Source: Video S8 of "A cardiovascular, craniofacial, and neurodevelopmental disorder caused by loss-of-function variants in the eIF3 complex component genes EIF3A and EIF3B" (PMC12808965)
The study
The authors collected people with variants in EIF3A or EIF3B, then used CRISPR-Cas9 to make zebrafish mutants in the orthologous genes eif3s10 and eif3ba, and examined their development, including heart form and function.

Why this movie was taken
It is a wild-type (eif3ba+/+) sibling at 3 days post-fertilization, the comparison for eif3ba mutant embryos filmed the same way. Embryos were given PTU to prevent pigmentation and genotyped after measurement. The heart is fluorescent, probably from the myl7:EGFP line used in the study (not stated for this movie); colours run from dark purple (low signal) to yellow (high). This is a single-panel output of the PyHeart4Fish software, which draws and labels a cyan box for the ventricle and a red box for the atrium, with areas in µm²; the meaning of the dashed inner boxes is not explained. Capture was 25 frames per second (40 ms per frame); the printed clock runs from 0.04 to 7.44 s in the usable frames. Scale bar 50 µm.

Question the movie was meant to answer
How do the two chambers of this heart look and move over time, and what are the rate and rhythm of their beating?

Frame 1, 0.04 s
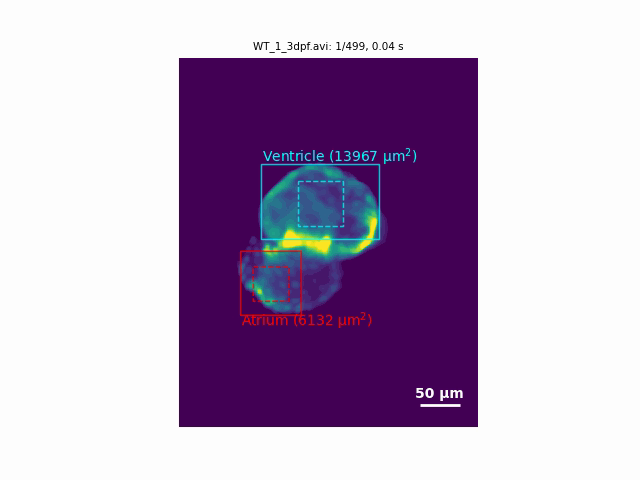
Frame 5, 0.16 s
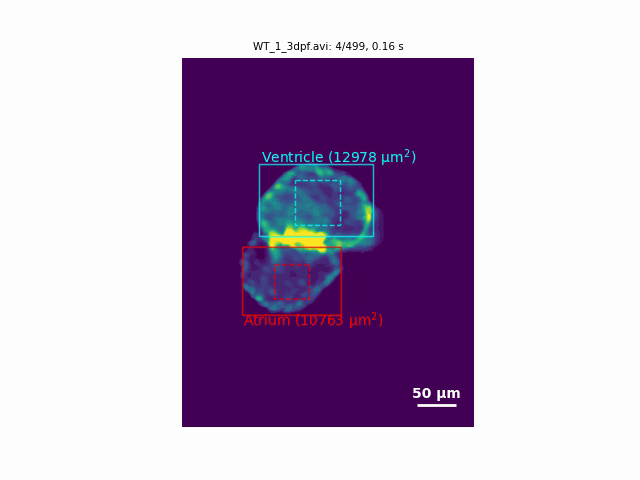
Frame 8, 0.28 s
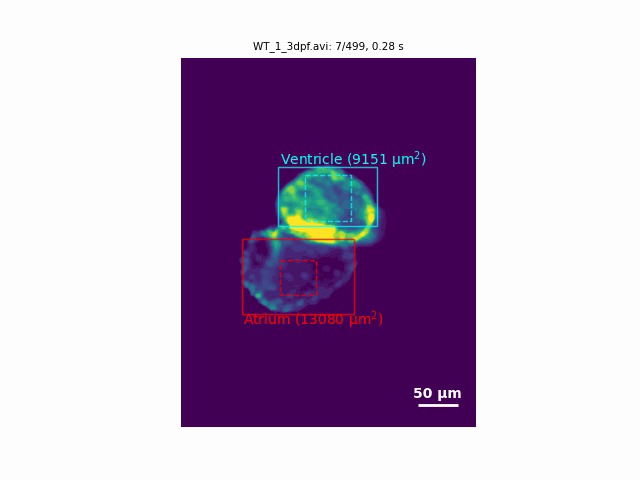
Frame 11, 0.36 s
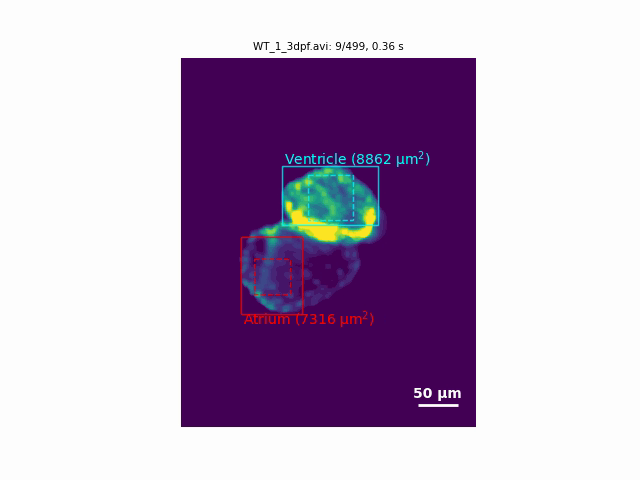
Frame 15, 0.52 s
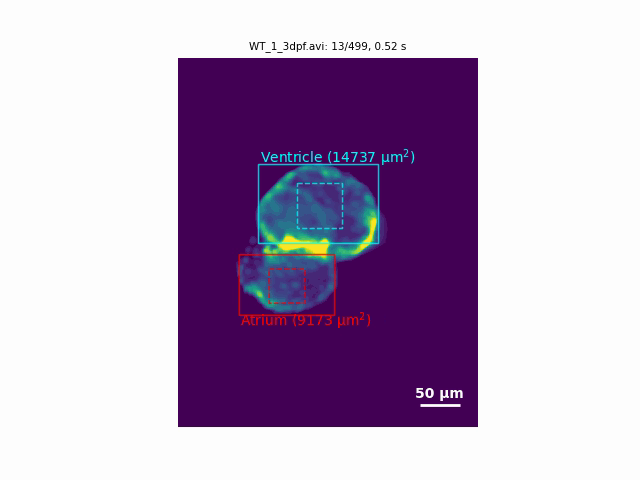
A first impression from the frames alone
The heart works like a piston: the base shuttles while the outer ends stay fixed and summed chamber area is nearly constant. Between 0.44 and 0.52 s the ventricular base moves roughly 25-30 µm (scale derived from the boxes). The ventricle's far edge and the atrium's far edge shift only a few µm, so total heart length hardly changes. Where the atrial wall is fully detected, summed box areas stay within about 7%: 23910 µm² at 0.52 s, 23539 at 2.96 s and 23552 at 0.88 s. The lowest sum is 22231 at 0.28 s. Mammalian hearts are known to keep nearly constant total volume by moving the atrioventricular plane. A similar reciprocal mechanism, perhaps helped by confinement in the pericardial sac, may already act in this two-chambered embryonic heart. The mid-systolic dip suggests that atrial refilling lags ventricular ejection. Boxes are flat rectangles, so constant volume is inferred, not seen.

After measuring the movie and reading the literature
Fish heart chambers trade size at constant length
In two of two normal 3-day-old zebrafish hearts filmed, the wall between the chambers moves back and forth each beat (about 26-29 µm in the main movie) while heart length and outline area change little; but the picture is re-cropped around the heart, so it cannot show that the outer ends stand still, and volume was never seen.

The first reader saw a piston: the base between the chambers shuttles, the outer ends stay put and summed chamber area hardly changes. The decisive tests, three-dimensional volume, the walls' position in the embryo and the effect of the pericardium, cannot be run on these movies. What can be measured inside the heart is mostly right, in two of two wild-type embryos.

The main heart beats about 131 times a minute. The bright band at the atrioventricular base moves about 26 µm each beat, or 29 µm if the drawn scale bar is trusted instead of the boxes. Ventricular and atrial parts of the outline each change by about 46% in opposite directions, yet the whole outline changes by 6.4%. A crude volume changes by 12%, a third of the ventricular swing. The smallest total falls in mid-to-late ventricular systole. Printed box sums agree, 22231 to 24094 µm² over one beat. The other wild type repeats reciprocal areas, an 8.3% outline range and nearly constant length.

Some results cut the other way. Mutant mmc8 varies more in length and outline, but mutants mmc12 and mmc13 show small outline ranges of 6.0% and 9.7%, though poorly segmented. A small range is therefore not shown to be a mark of healthy pumping. My mask also clips the ventricle's top and may understate change.

The display is the main trap. Picture width follows heart width in the three best-segmented movies, and picture height is fixed. The scale bar shortens as the heart lengthens in four of six movies, so the height is probably cropped to the heart too. Outer walls would look pinned whatever they did. Length is constant to about 6%; position is unknown.

The simplest account is two chambers in series beating in turn between anchored poles. The source paper plots opposite traces (Figure 4E), and the nearest paper, PMC6826023, calls mirror-image chamber areas expected. What is left as new is the amount of base travel and the near-constant sum in two embryos. Pericardial confinement is known to increase base travel in a human heart model, and a systolic volume debt is described in pigs; neither was tested in the fish. This is a plausible new case of a known kind, not a discovery. Uncropped raw video, then three-dimensional volumes with and without an opened pericardium, would decide it.

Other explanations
1) Pericardial confinement makes base descent draw blood into the atrium (the reader's mechanism). The needed tests - seeing the sac, opening it, measuring pressure or atrial inflow - cannot be run on these movies. For: small net change in 2 wild types; more change in mutant mmc8. Against: mutants mmc12 and mmc13 also have small outline ranges (6.0%, 9.7%), and mmc8 is also unlooped and slow, so mutants do not isolate confinement. As an important contributor: about 20%, a prior rather than a result. 2) Pure display artefact of re-cropping. Explains pinned edges, not band travel inside the heart or opposite printed areas; red-box scale in the main movie is 1.167-1.183 in 7 of 8 frames checked, 1.196 in the other. As the whole explanation: under 5%. 3) Box artefact: boxes share the long axis, so their sum tends to be conserved with length. Contributes, but an outline without boxes gives the same result. 4) Viewing angle: out-of-plane motion could hide volume change; 3D imaging is needed and not available. About 20% that true total change is much larger.

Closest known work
Nearest: PMC6826023 (opened), zebrafish embryo light-sheet chamber areas with the 'expected mirror-image' pattern; same reciprocity, but passages read do not sum chambers or measure base travel. Left as new: only the size of base travel, length and summed outline in 2 wild-type embryos. Mechanism: PMC7677892 (opened), human model in which pericardium restricts outer walls and raises base travel fourfold in ejection; PMC7052588 (opened), pigs, ejected volume exceeds simultaneous atrial inflow and the debt is made up by the epicardial crescent effect, like the systolic dip; its references to Bowman & Kovács and Waters et al. on near-constant volume were not opened. PMC4328963 (opened): the base as a piston, human. PMC10126419 (opened): the software; heart region found by threshold, chamber areas per frame. PMC10283270 (opened): larval zebrafish cell tracking, atrial cell displaced most of three example cells; this does not favour the canal as the main mover, though cell positions differ. PMC8284633, PMC5679653: seen in search only.

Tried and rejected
Absolute outer-wall motion: not recoverable. Scale bar as a fine ruler: whole-pixel steps (38.2 or 39.2 px), and it disagrees with box scale by about 9%. First silhouettes took in label text or lost the dim atrium; discarded for the main movie, except heart length from a check. Cyan-box edges often misdetected, so only red boxes set the scale. Duplicate display frames (100 of 599) removed. One run returned nothing. Mutants mmc11-13 rejected as clean controls, though their numbers are reported.

